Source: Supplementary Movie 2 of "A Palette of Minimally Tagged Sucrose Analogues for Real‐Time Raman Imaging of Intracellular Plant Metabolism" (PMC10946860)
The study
The authors make sucrose analogues carrying very small Raman tags and test them as probes for imaging sucrose in live plant cells. Compound 6 is sucrose with an alkyne tag.

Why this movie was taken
Live tobacco BY-2 cells, which grow connected to each other, were incubated with compound 6 in the medium (125 mM in the main-text experiment) and filmed by stimulated Raman scattering microscopy. The single panel shows the signal at 2116 cm-1, the alkyne vibration, in pseudo-colour; black appears to be low signal and brighter blue higher signal. No dye or fluorescent protein is described. The main-text time-lapses lasted about 30 min; the movie is listed at 10 frames per second, probably playback speed. No clock or scale bar is visible in the frames supplied, so the real frame interval and scale are unsure.

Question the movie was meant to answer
How does the alkyne signal inside and outside the cells behave over time, and does it differ between cells or between regions of a cell?

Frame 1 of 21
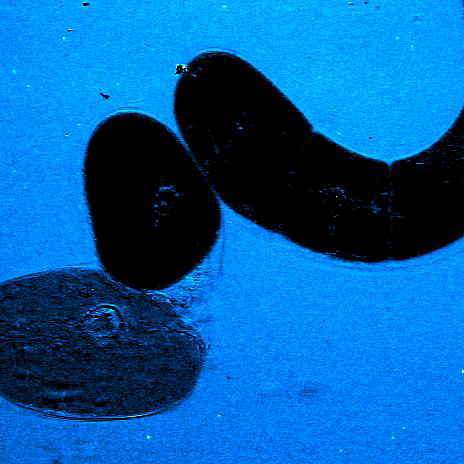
These are tobacco BY-2 cells, which live on sugar from their medium. Typically a thin layer of cytoplasm and a nucleus hung on strands surround a large vacuole. The wall lets small sugars through, so the plasma membrane is the main gate. In plant cells generally, sucrose crosses it on proton-coupled carriers, or wall invertase splits it first and hexose carriers import the products; endocytosis can add some. Neighbours in a file may also share sugar through plasmodesmata. The alkyne on compound 6 vibrates where cell molecules are almost silent, so the 2116 cm-1 signal tests whether a tagged sucrose gets in, and where it goes.

At this moment the medium is loaded with analogue, but four cells, three in a curved file and one beside it, still exclude it: their interiors are almost signal-free, with sharp boundaries. Faint specks around their probable nuclei and strands could be early analogue, or background from dense organelles.

The fifth cell is different. Signal already fills it, though below the level of the medium, and outlines a ring that is probably its nucleus. Such even filling, with no clear vacuole excluded, suggests a leaky, perhaps dying cell, but faster uptake cannot be ruled out from one frame.

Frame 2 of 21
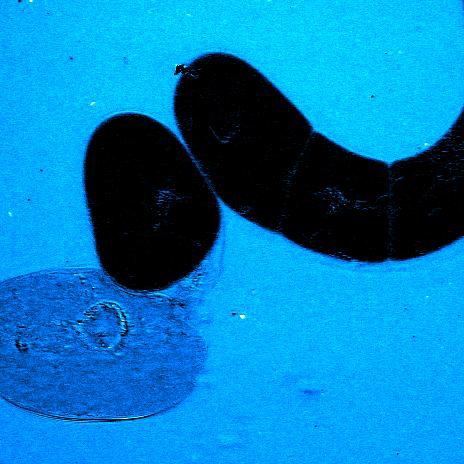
The fifth cell is filling from the medium: in one frame its interior signal climbs from about a fifth to nearly three-fifths of the outside level. The medium also reads brighter, but the cell gained much more, so this is real entry. The analogue rises almost evenly through the region a large vacuole should occupy, which strengthens the leaky-cell reading: sucrose is probably diffusing down its gradient through a failed plasma membrane and tonoplast. Carriers would be unlikely to fill so large a volume this fast, though the frame interval is unknown. The probable nucleus now shows a wider, clearer outline; it may be swelling as the cell loses osmotic control, or a different focal plane may be in view.

The four other cells still exclude the analogue, so their membranes are holding. The cross-walls between the file cells read brighter, but only about as much as the medium does, so this does not show analogue spreading within the walls. Their perinuclear specks shift without a clear rise, so they do not yet demonstrate uptake.

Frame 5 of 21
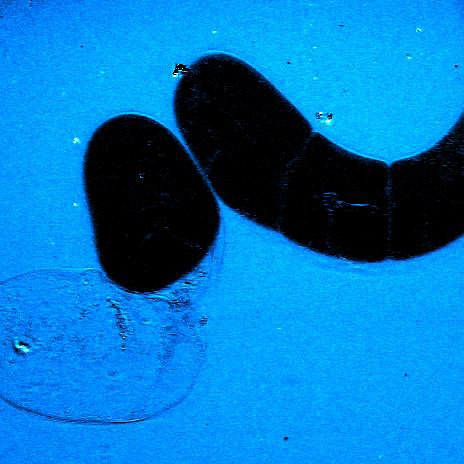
The fifth cell no longer holds its barrier to the analogue: its interior has risen to about 85% of the medium's level, and each frame's gain has been smaller than the last as the gap closed. Such slowing, evenly through the cell and with no excluded vacuole, is what passive diffusion predicts; the leaky membrane is probably the slow step, with mixing inside much faster. The wall still holds the cell's outline, so it persists as a porous case around contents that can no longer keep sugar out. The granular ring around the probable nucleus widened a little more and opened on one side while the cell was still filling, then broke into pieces, and is now mostly one arc. Its organelles or envelope are probably spreading and dispersing as the dead or dying cell comes apart, which fits swelling before breakup, though drift out of focus could contribute.

The other four still exclude the analogue. In the middle file cell, a thin line from near the nucleus toward the next cross-wall has sharpened and persisted, probably a cytoplasmic strand crossing the vacuole. It may carry a little analogue, but organelle background could look the same, and the vacuole stays empty.

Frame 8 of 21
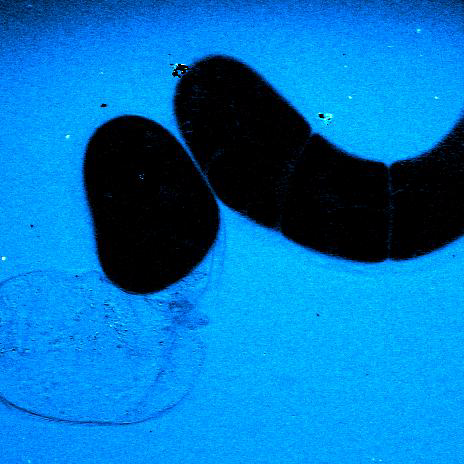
The fifth cell now behaves as a porous shell: analogue has levelled off throughout it at about 86% of the outside level, with no sign of a barrier re-forming. The remaining shortfall may be volume still taken up by cell contents. The granular arc near its probable nucleus thins to scattered specks, and a bright granule farther along the cell is gone, so its contents are probably still dispersing, although a focus shift could remove them too. Inside the wall, at the end near the neighbouring cell, a low-signal contour becomes clearer. In the first frame the signal-poor interior reached the wall at this end, so the contour may be the protoplast edge, now collapsed away from the wall; a wall fold is also possible.

The other four cells keep their sharp boundaries and signal-poor vacuoles, so any carrier uptake remains too small to see here. The strand in the middle file cell fades to a trace, weakening the idea that it was loading analogue. Cytoplasmic strands usually move and remodel, so it probably left the focal plane.

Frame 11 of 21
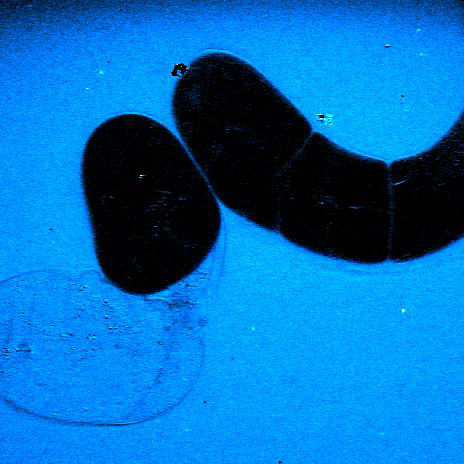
The four intact cells are still alive by the barrier test: they keep the analogue out of their vacuoles while their cytoplasm keeps rearranging. The strand in the middle file cell returns, brightens and then breaks into segments, so its earlier fading was not a permanent loss. Bright granules in the first file cell appear and are gone within a few frames, streaks return around the probable nucleus of the cell beside the file, where specks lay at the start, and a curved strand appears by the third file cell's cross-wall. In BY-2 cells, myosins haul organelles along actin through such strands, which would explain these brief signals.

More cytoplasm shows 2116 cm-1 signal than before, so a little analogue may be entering there. However, the cross-walls dim and recover and the cell rims broaden over the same frames, so a focus shift could explain it.

The fifth cell stays at its plateau, but granules reappear inside it, weakening my earlier reading that its contents were steadily dispersing.

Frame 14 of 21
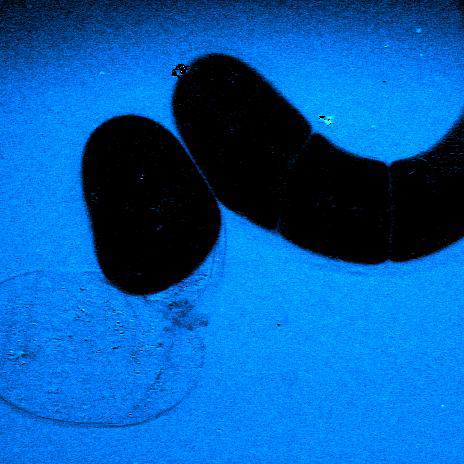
The four intact cells still hold their barrier, and their cytoplasm shows no build-up of analogue. The streaks around the probable nucleus of the cell beside the file thin to a few specks, the middle file cell's strand shrinks to faint traces, and the third cell's curved strand is lost. This weakens my earlier suggestion that a little analogue was entering the cytoplasm. Retained sugar should accumulate, whereas these signals come and go, as expected of organelles moving through the focal plane. The cross-walls and medium dim too, so focus or signal drift probably contributes; cells with empty vacuoles are not visibly draining the medium. One granule in the cell beside the file has flickered but kept its place since frame 4, so it may be an anchored organelle or something fixed to the wall.

The fifth cell remains at its plateau. The low-signal clump where it meets its neighbour looks more distinct, but it was as dark in frame 9, so this is probably focus rather than debris gathering. Much of it lies in the crevice between the two cells, at or outside the fifth cell's early boundary, and may be wall material or spilled contents.

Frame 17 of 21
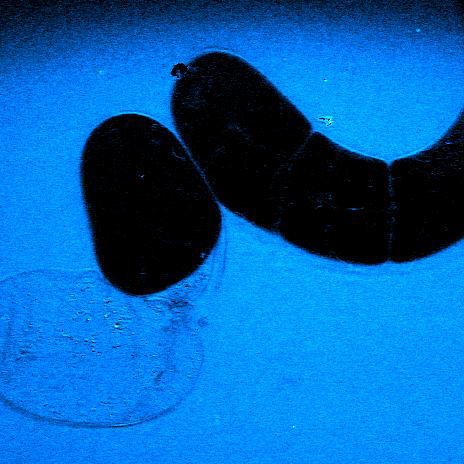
The four intact cells still keep the analogue out, and faint cytoplasmic signals come and go behind that unchanged barrier. In the cell beside the file, a dense cluster of streaks flares at the probable nucleus and is gone one frame later, too brief for stored sugar. In that same frame the cross-walls and other cytoplasmic traces nearly vanish in all the intact cells, and the cluster lies where specks were seen at the start, so the focal plane probably shifted onto organelles that stay packed around the nucleus; streaming of a new group is less likely. The granule above it disappears in that frame, returns brightly and dims in the same place, so it is something fixed that drifts through focus. In the middle file cell, the strand returns along its old path to the cross-wall, so it probably persisted as a cytoplasmic route out of view.

Cross-walls sharpen and cell edges brighten in several cells together, which fits focus returning better than analogue collecting at the membranes. The vacuoles stay empty.

The fifth cell remains at its plateau. The clump in the crevice beside its neighbour looks patchier but keeps its place, as loose remains would when focus changes.

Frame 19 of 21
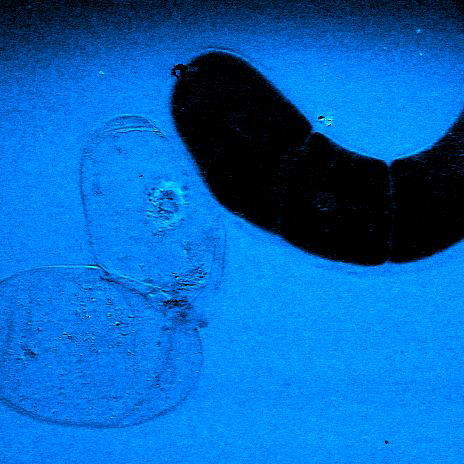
The cell beside the file has abruptly lost its barrier, and its protoplast is coming off the wall. Analogue first rises to about a fifth of the outside level across its interior, a little higher near the rim. In the same frame an uneven protoplast edge stands away from the wall at both ends and along the first file cell, with signal filling the gap. One frame later the interior matches the medium, a much quicker finish than the fifth cell's. Filling of the space a vacuole should occupy points to failure of both plasma membrane and tonoplast, with sucrose diffusing inward. In BY-2 cells killed by heat, plasma-membrane leakage likewise goes with detachment from the wall [PMC8117276], so this looks like death rather than regulated uptake. The trigger is unknown: osmotic stress, laser damage or toxicity could each contribute. Refraction probably adds to the bright fringe at the far end.

The region around the probable nucleus lags at first, then stands out as a granular ring with a lower-signal centre, probably crowded organelles around it. A contour still lies inside the wall at the far end, consistent with the retracted protoplast, while the wall keeps its shape.

The three file cells still exclude analogue, even the one alongside, so entry is decided cell by cell. Barrier integrity earlier did not predict lasting survival.

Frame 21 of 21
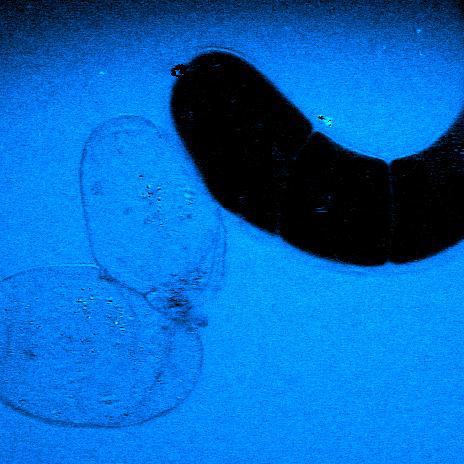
The newly leaky cell has equilibrated and is losing its internal order. Its interior stays at the medium's level, with no excluded vacuole, while the granular ring around its probable nucleus widens slightly into a looser cluster, then falls to a few specks. In the fifth cell too the ring widened before it broke up, but there it opened while filling was still under way. Both fit organelles dispersing after membrane failure, though a focus change could contribute. The contour inside the far wall fades to a trace, perhaps because the detached membrane is dispersing or leaving focus; the wall itself keeps its shape. The fixed granule remains in place, now as a dark spot, although the contents around it have come apart, so it is more likely stuck to the wall or outside the cell than held by living cytoplasm.

The fifth cell stays at its plateau. The three file cells still exclude analogue, with only brief streaks near the middle cell's probable nucleus, so they show no build-up.

Over the movie, then, the clear entry of compound 6 is cell by cell, probably passive diffusion through failed membranes, gradual in one cell and nearly at once in the other. Slow carrier uptake below the displayed signal range remains possible in the intact cells.

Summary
BY-2 cells normally control sugar entry at the plasma membrane, while their walls admit small sugars. Here that barrier, not the wall, decides where compound 6 goes. At frame 1 the fifth cell already held about a fifth of the outside signal; it reached 57% by frame 2 and about 85% by frame 5, then levelled off, probably because sucrose diffused through leaky membranes. Its perinuclear ring widened and broke up while it filled. The cell beside the file excluded the analogue through frame 17. In frame 18 its protoplast came off the wall and its interior rose to about a fifth of the medium; by frame 19 it matched the medium, and by frame 21 its perinuclear ring had broken into specks. The three file cells stayed almost signal-free throughout. A strand in the middle cell came and went along one path, without lasting gain, and many flickers coincided with focus changes, so these signals are better read as organelles than stored sugar. Real times are unknown; if the movie spans about 30 minutes, each frame is roughly 1.5 minutes.

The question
Partly answered. Outside, signal stayed high, apart from regional dimming that is probably optical. Inside, behaviour differed sharply between cells: one was filling from frame 1 and levelled off near 85% of the medium by about frame 5, one excluded analogue until frame 17 and had equilibrated by frame 19, and three never visibly filled. Within filled cells, signal was nearly uniform, with no excluded vacuole; only organelles, walls and debris stood out. Intact cells showed faint, transient cytoplasmic signals and cross-wall lines, but no progressive rise. In the study's other recording, probably the one with ordinary sucrose added, cells likewise stayed dark and none filled in 13 frames. The movie does not show regulated uptake, and cannot exclude slow uptake, because most of each intact interior sits at the bottom of the display range. Membrane failure is inferred, since no viability marker was used.

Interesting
1. The second cell to fail shares a boundary with the first, while the file cells survived. Damage or a death signal might pass between them, or both might be weak or laser-stressed. Low confidence, from one pair. Test: add propidium iodide, lower the laser dose, and compare failure times in touching and separated cells.

2. The two leaky cells filled differently: one over several frames with ever smaller gains, the other almost completely between two frames. Leak size may differ, from partial permeability to rupture. In both, the perinuclear ring widened and then broke up, during filling in the first and after it in the second. Moderate confidence in the timing, low in the cause. Test: label plasma membrane, tonoplast, nuclear envelope and actin, and image faster in three dimensions.

3. The second cell's wall outline barely changed between frames 17 and 21, although its protoplast detached in frame 18 and a leaky cell should lose turgor. The wall may be stiff, or turgor may already have been low in concentrated sugar. Moderate confidence in the observation. Test: measure turgor by pressure probe or indentation before failure, and vary osmolarity with a sugar the cells do not take up.

